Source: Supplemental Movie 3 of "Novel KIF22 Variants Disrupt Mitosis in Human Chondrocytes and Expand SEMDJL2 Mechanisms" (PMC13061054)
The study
KIF22 is a motor protein that binds chromosomes and microtubules and pushes chromosome arms away from the spindle poles. Variants in its gene are associated with a rare skeletal disorder, SEMDJL2. The authors express normal or patient-variant KIF22 in a human chondrocyte line (CHON-001) and examine cell division.

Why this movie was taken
It compares a previously known "hotspot" variant, R149Q, with wild-type KIF22. Left panel: a cell expressing KIF22-WT-GFP. Right panel: a cell expressing KIF22-R149Q-GFP. Expression was induced with doxycycline; the cells' own KIF22 is also present. Green is GFP-tagged KIF22, whose signal the authors use to track the chromosome masses; magenta is SiR-tubulin, labelling spindle microtubules. Live imaging with a 60X objective, 3 focal planes, at 37°C, starting from cells in metaphase. One frame per minute, 14 frames, with a printed clock from 1 to 14 min. Scale bar 10 µm.

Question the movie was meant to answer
How do the chromosomes and the spindle behave during division in a chondrocyte expressing KIF22-R149Q, compared with one expressing wild-type KIF22?

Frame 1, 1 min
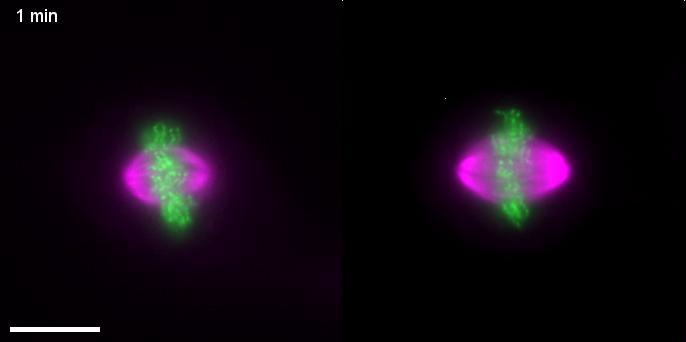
Two chondrocytes are at metaphase, each holding its chromosomes in balance between the poles of a bipolar spindle. Kinetochore fibres pull sister chromatids toward opposite poles while cohesin holds them together. KIF22, a kinesin-10 bound along the chromosome arms, walks on spindle microtubules toward their plus ends and so pushes the arms away from the poles (the polar ejection force). Normally, falling CDK1 activity at anaphase onset lets phosphatases switch this push off as separase cuts cohesin, so the chromosomes can travel poleward. In other human cell lines, hotspot motor-domain variants such as R149Q keep KIF22 pushing in anaphase, and segregating chromosomes can drift back toward the midzone. The movie tests whether chondrocytes do the same, even with their own KIF22 present.

In both cells KIF22-GFP coats one compact plate across the spindle equator, with SiR-tubulin densest toward the two poles and no gap between sister sets. The R149Q protein therefore still binds chromosomes, and its cell has aligned them. Arms protrude beyond the spindle's edges in both, including one bent sideways at the R149Q plate's rim. The R149Q spindle is longer (about 13 versus 10 µm), but one cell each, possibly tilted differently, cannot tie that to the variant.

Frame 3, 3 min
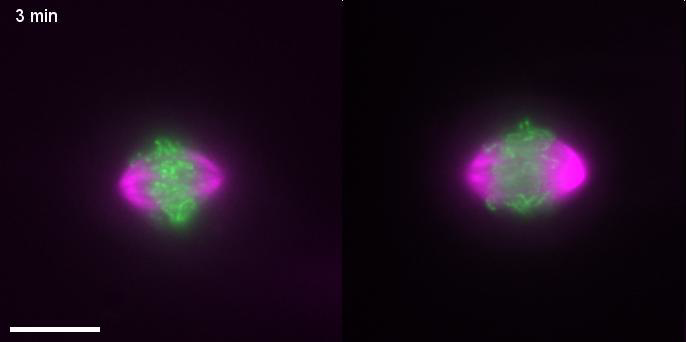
Both cells appear to have entered anaphase. Separase has presumably cut cohesin, so the shortening kinetochore fibres can draw sister chromatids apart. At 2 min the wild-type plate is still compact and the R149Q plate only slightly broader. By 3 min the KIF22-GFP mass has widened to about 6 µm in the wild-type cell and 8 µm in the R149Q cell, while SiR-tubulin retreats into shorter caps at the poles. The R149Q cell has therefore started anaphase, and its variant motor does not block the first poleward movement.

Neither cell yet shows a clear gap between sister sets. In the R149Q cell some chromosome segments reach toward the poles at the spindle's edges, while others still bridge the equator. Arms normally trail behind their kinetochores this early, so this is not yet evidence of persistent ejection force. Each spindle has lengthened by only 1–2 µm, suggesting anaphase B, if begun, is at its start.

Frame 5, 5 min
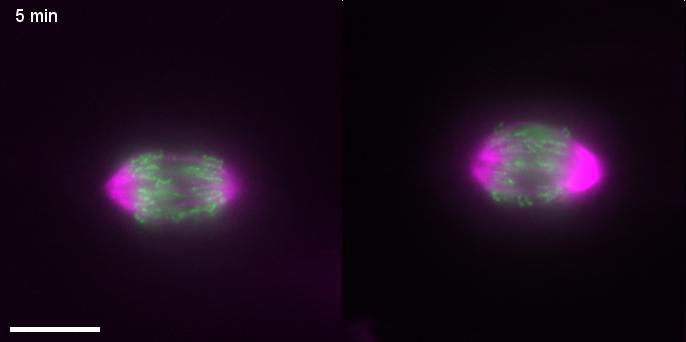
The two cells now diverge. The wild-type cell pulls its sister chromatids into two sets, while the R149Q cell slows before its sets come cleanly apart. In the wild-type cell, the outer edges of the KIF22-GFP masses reach about 11 µm apart and the central spindle is clearing, with arms trailing along it and a few still spanning the gap. Its spindle has lengthened from about 11.5 to 15 µm, so anaphase B sliding now adds to poleward pull.

The R149Q chromosomes led at 3 min but gained little after 4 min, staying about 9–10 µm across, and their spindle lengthened only 1–1.5 µm. Segments at the edges still sit near the poles, so their kinetochores probably remain attached and pulled. Many arms stay across the equator, densest along one side of the spindle. Persistent ejection force would explain this, but unresolved arm linkages or spindle tilt could contribute. The sets have stalled rather than clearly moved back.

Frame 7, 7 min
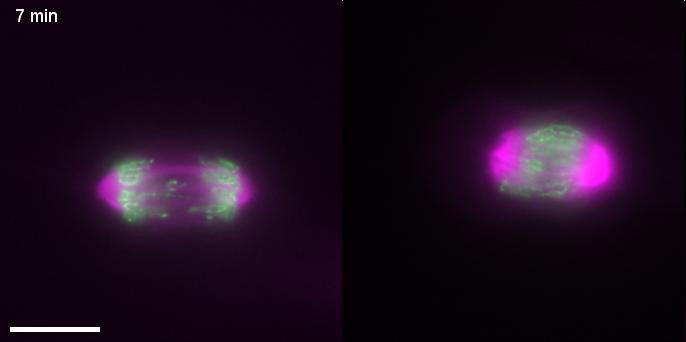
The R149Q chromosomes now move back toward the equator, while the wild-type cell nearly completes segregation. In the R149Q cell, the denser side of the KIF22-GFP mass shrinks along the spindle axis from about 8 to 6.5 µm, mostly after 6 min. The recoil there comes mainly from one end: those arms retreat from about 2 to nearly 4 µm from their pole, while the arms facing the other pole stay about 4 µm from it. The opposite side of the spindle still spans about 8 µm or more, so the reversal is uneven. This fits recongression seen with hotspot variants in other human lines: KIF22 probably still walks toward plus ends, and its push on the arms overcomes poleward pull.

The R149Q spindle also shortens slightly, by about 0.5–1 µm, when anaphase B should lengthen it. In HeLa cells R149Q likewise limits pole separation (PMC9302971), so this may belong to the same fault, though how the motor does it is unclear and tilt could contribute.

In the wild-type cell, the sets' outer edges reach about 14 µm apart, the spindle grows to 17 µm, and arms gather behind the leading edges. A small KIF22-bearing curl remains midway, either a trailing arm or a lagging chromatid.

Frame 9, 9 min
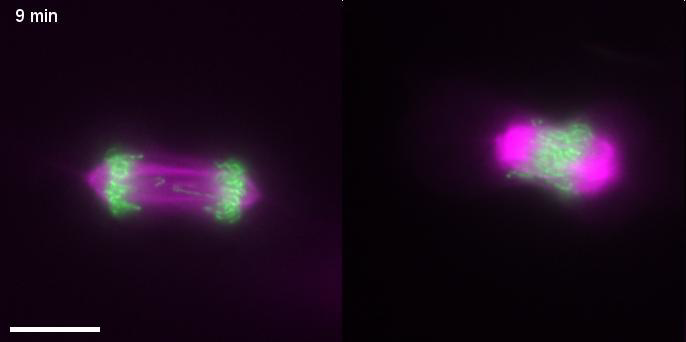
The R149Q chromosomes complete most of their return to the equator, while the wild-type cell moves its sister sets apart mainly by elongating the spindle. In the R149Q cell, the previously lagging side also recoils, gathering most KIF22-GFP into one tangled mass about 6 µm wide. One thin arm still reaches poleward along the spindle's edge. Both SiR-tubulin caps stay largely chromosome-free, fitting sustained KIF22 push, although an ingressing furrow might also compact the mass; the cortex is unlabelled. The spindle holds near 13.5 µm while its axis turns, so its shortening has not continued, but neither has anaphase B resumed.

The wild-type spindle grows from 17 to about 19.5 µm, and the sets' outer edges reach 16 µm apart, with chromosome-to-pole distance nearly unchanged. Sliding of the bundled midzone microtubules probably drives this. The sets tighten into compact plates as arms catch up; the small curl shifts toward one set, while a thin arm trails from the other.

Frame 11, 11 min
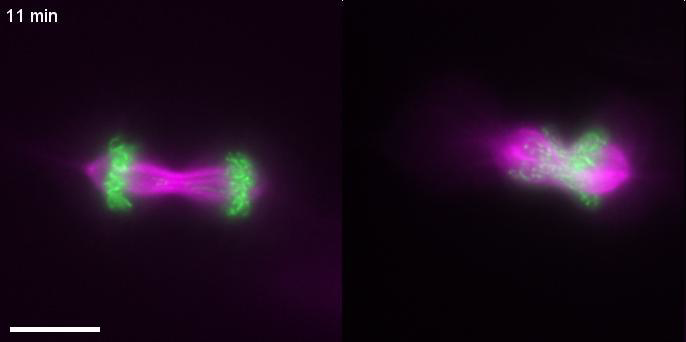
Both cells now appear to start cytokinesis, but only the wild-type cell has cleared chromosomes from the division plane. Its midzone microtubules, parallel at 10 min, draw into a waist by 11 min, as expected when a RhoA-driven actomyosin ring squeezes them together. The sister sets move only about 0.5–1 µm further apart, so segregation is nearly finished. The small KIF22-bearing curl and the thin arm persist, faint, on opposite sides of the waist.

The R149Q mass narrows at its middle from about 7 to 4 µm, and its notch is already clear at 10 min, a minute before the wild-type waist. The membrane is unlabelled, but an ingressing furrow best explains this. KIF22-GFP-coated arms stretch through the waist and splay around both SiR-tubulin caps, with the brighter share on one side. SiR-tubulin also strengthens across the waist, so interpolar microtubules are probably being gathered there despite the chromatin. The spindle lengthens by about 1–1.5 µm, so late anaphase B sliding or squeezing of chromatin into both halves may be separating the poles. Mitotic exit thus proceeds despite failed segregation, risking uneven inheritance or a chromatin-blocked furrow.

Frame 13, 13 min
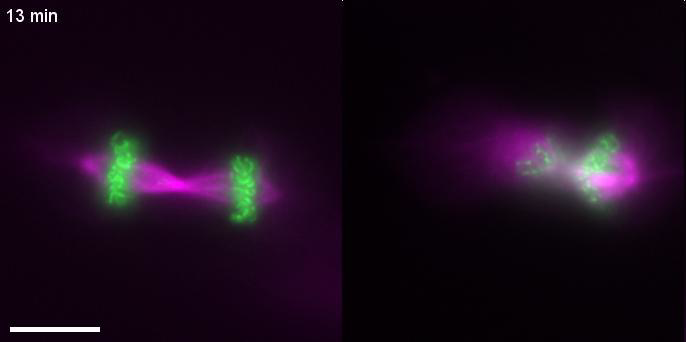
The R149Q cell now parts its tangled chromosomes into two unequal groups, probably because the furrow keeps closing on them. Over 12 to 13 min, distinct KIF22-GFP-coated arms leave the waist, opening a hazy gap of about 3 µm, while the groups' outer edges stay roughly 10–11 µm apart. The chromatin thus mainly clears the middle rather than advancing far poleward. A SiR-tubulin strand runs through the waist at 12 min, so some microtubules do bundle there; by 13 min it is dimmer toward the blurred half. Chromatin still drapes over the midzone-facing side of one SiR-tubulin cap, as expected if the ejection push persists. The dimmer group lies in the half drifting out of focus, which exaggerates the imbalance, and the haze could hide chromatin still crossing the waist. Clean separation, or a "cut", is therefore unproven.

The wild-type cell squeezes its midzone microtubules to a bundle about 1.5–2 µm wide, consistent with advanced furrow ingression. Its spindle grows from about 20 to 22 µm, but its compact sister sets separate by only about 0.5 µm more: segregation is essentially complete. The small curl and thin arm become hard to see, perhaps by leaving focus.

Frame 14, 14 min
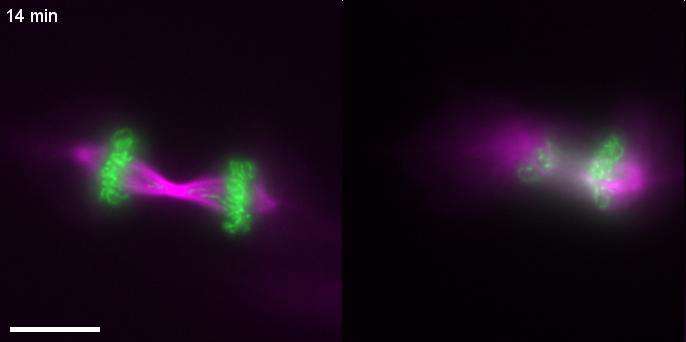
The R149Q cell ends the movie with its chromosomes in two unequal groups, parted mainly across the constricting middle rather than pulled to the poles. The gap between distinct KIF22-GFP-coated arms opens from about 3 to 4.5 µm, yet the groups' outer edges remain 11–12 µm apart. Arms still loop on the midzone-facing side of a SiR-tubulin cap, fitting continued ejection force. Haze persists between the groups, so a clean split remains unproven. The SiR-tubulin strand that crossed the waist at 12 min is no longer resolved, but this half is out of focus, so its loss cannot be inferred.

In the wild-type cell, chromosome separation and spindle length have plateaued (about 17–18 and 21–22 µm), while the midzone microtubules stay tightly bundled. The KIF22-bearing curl and thin arm show again on either side of the constriction, close to where they lay at 11 min. They had therefore only dimmed, probably out of focus, and are most likely trailing chromatin rather than motor newly loaded on microtubules.

This pair supports dominant recongression with R149Q in chondrocytes: anaphase starts, reverses, and constriction proceeds anyway. One cell each cannot show how often this occurs, and the movie stops before abscission or nuclear reformation.

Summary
KIF22 binds chromosome arms and pushes them toward microtubule plus ends, helping to centre them at metaphase. At anaphase this push normally falls, so kinetochore fibres can draw sister chromatids poleward before the midzone pushes the poles apart. Both chondrocytes begin with aligned plates (1–2 min) and appear to enter anaphase by 3 min.

The wild-type cell separates two sets by 5 min and lengthens its spindle from about 11.5 µm at 3 min to 19.5 µm by 9 min. Its midzone microtubules draw into a waist at 11 min, and segregation plateaus at about 17–18 µm across the sets by 14 min. A small curl and a thin arm of KIF22-bearing material, probably trailing chromatin, remain on either side of the waist.

The R149Q chromosomes spread to about 9 µm, stall at 4–5 min, then recoil, first from one pole, gathering into a tangled mass about 6 µm wide by 9 min. Its spindle stays near 13–16 µm while its ends can be followed. A presumed furrow narrows the mass from 10 min, microtubules gather in the waist at 11–12 min, and the chromosomes part into two unequal groups over 12–14 min, without moving much closer to the poles.

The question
The R149Q cell starts anaphase but does not sustain it: its chromosomes stall (5 min), return toward the equator (7–9 min), and part unequally as the middle constricts (11–14 min). Its spindle elongates little. The wild-type cell instead separates compact sets steadily while its spindle roughly doubles in length.

The movie answers clearly for this pair, but only partly for the variant in general. With one cell each, it cannot give frequency or exclude differences in expression level, which in HeLa cells correlates with the severity of recongression (PMC9302971). The study's companion movies suggest the outcome varies: one R149Q chondrocyte given control siRNA keeps two sets only a short distance apart without full reversal, while one depleted of its own KIF22 separates and then merges them. Recongression here despite the cell's own KIF22 fits the dominant effect reported in HeLa cells. Persistent ejection force is the likely cause, but force and motor activity were not measured. The R149Q cell also drifts out of focus, leaving its final separation uncertain.

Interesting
1. The R149Q spindle shortens slightly (about 0.5–1 µm) as its chromosomes recoil, yet SiR-tubulin gathers through its waist at 11–12 min. The variant may thus impair pole separation without preventing microtubule bundling. HeLa cells expressing R149Q also separate their poles less (PMC9302971). Moderate confidence, because tilt and focus could contribute. Test: track poles in 3D and image PRC1 and KIF4A with R149Q or a motor-dead R149Q.

2. The R149Q chromosomes occupy the waist as it narrows, then part unequally (10–14 min). Constriction may sort or break chromatin; in HeLa cells about a third of R149Q divisions fail cytokinesis instead (PMC9302971). The narrowing is clear; its mechanism and any damage are guesses. Test: label membrane and DNA, inhibit myosin II, then follow daughters for binucleation, micronuclei and γH2AX.

3. KIF22-WT-GFP stays on chromosomes throughout anaphase, suggesting that the normal off-switch lowers motor activity rather than releasing KIF22. Fairly confident: photobleaching in HeLa cells shows little exchange in metaphase or anaphase, for wild type and R149Q alike (PMC9302971). Test: repeat photobleaching in chondrocytes, and ask whether a phospho-null tail (T463A) restores segregation to R149Q.

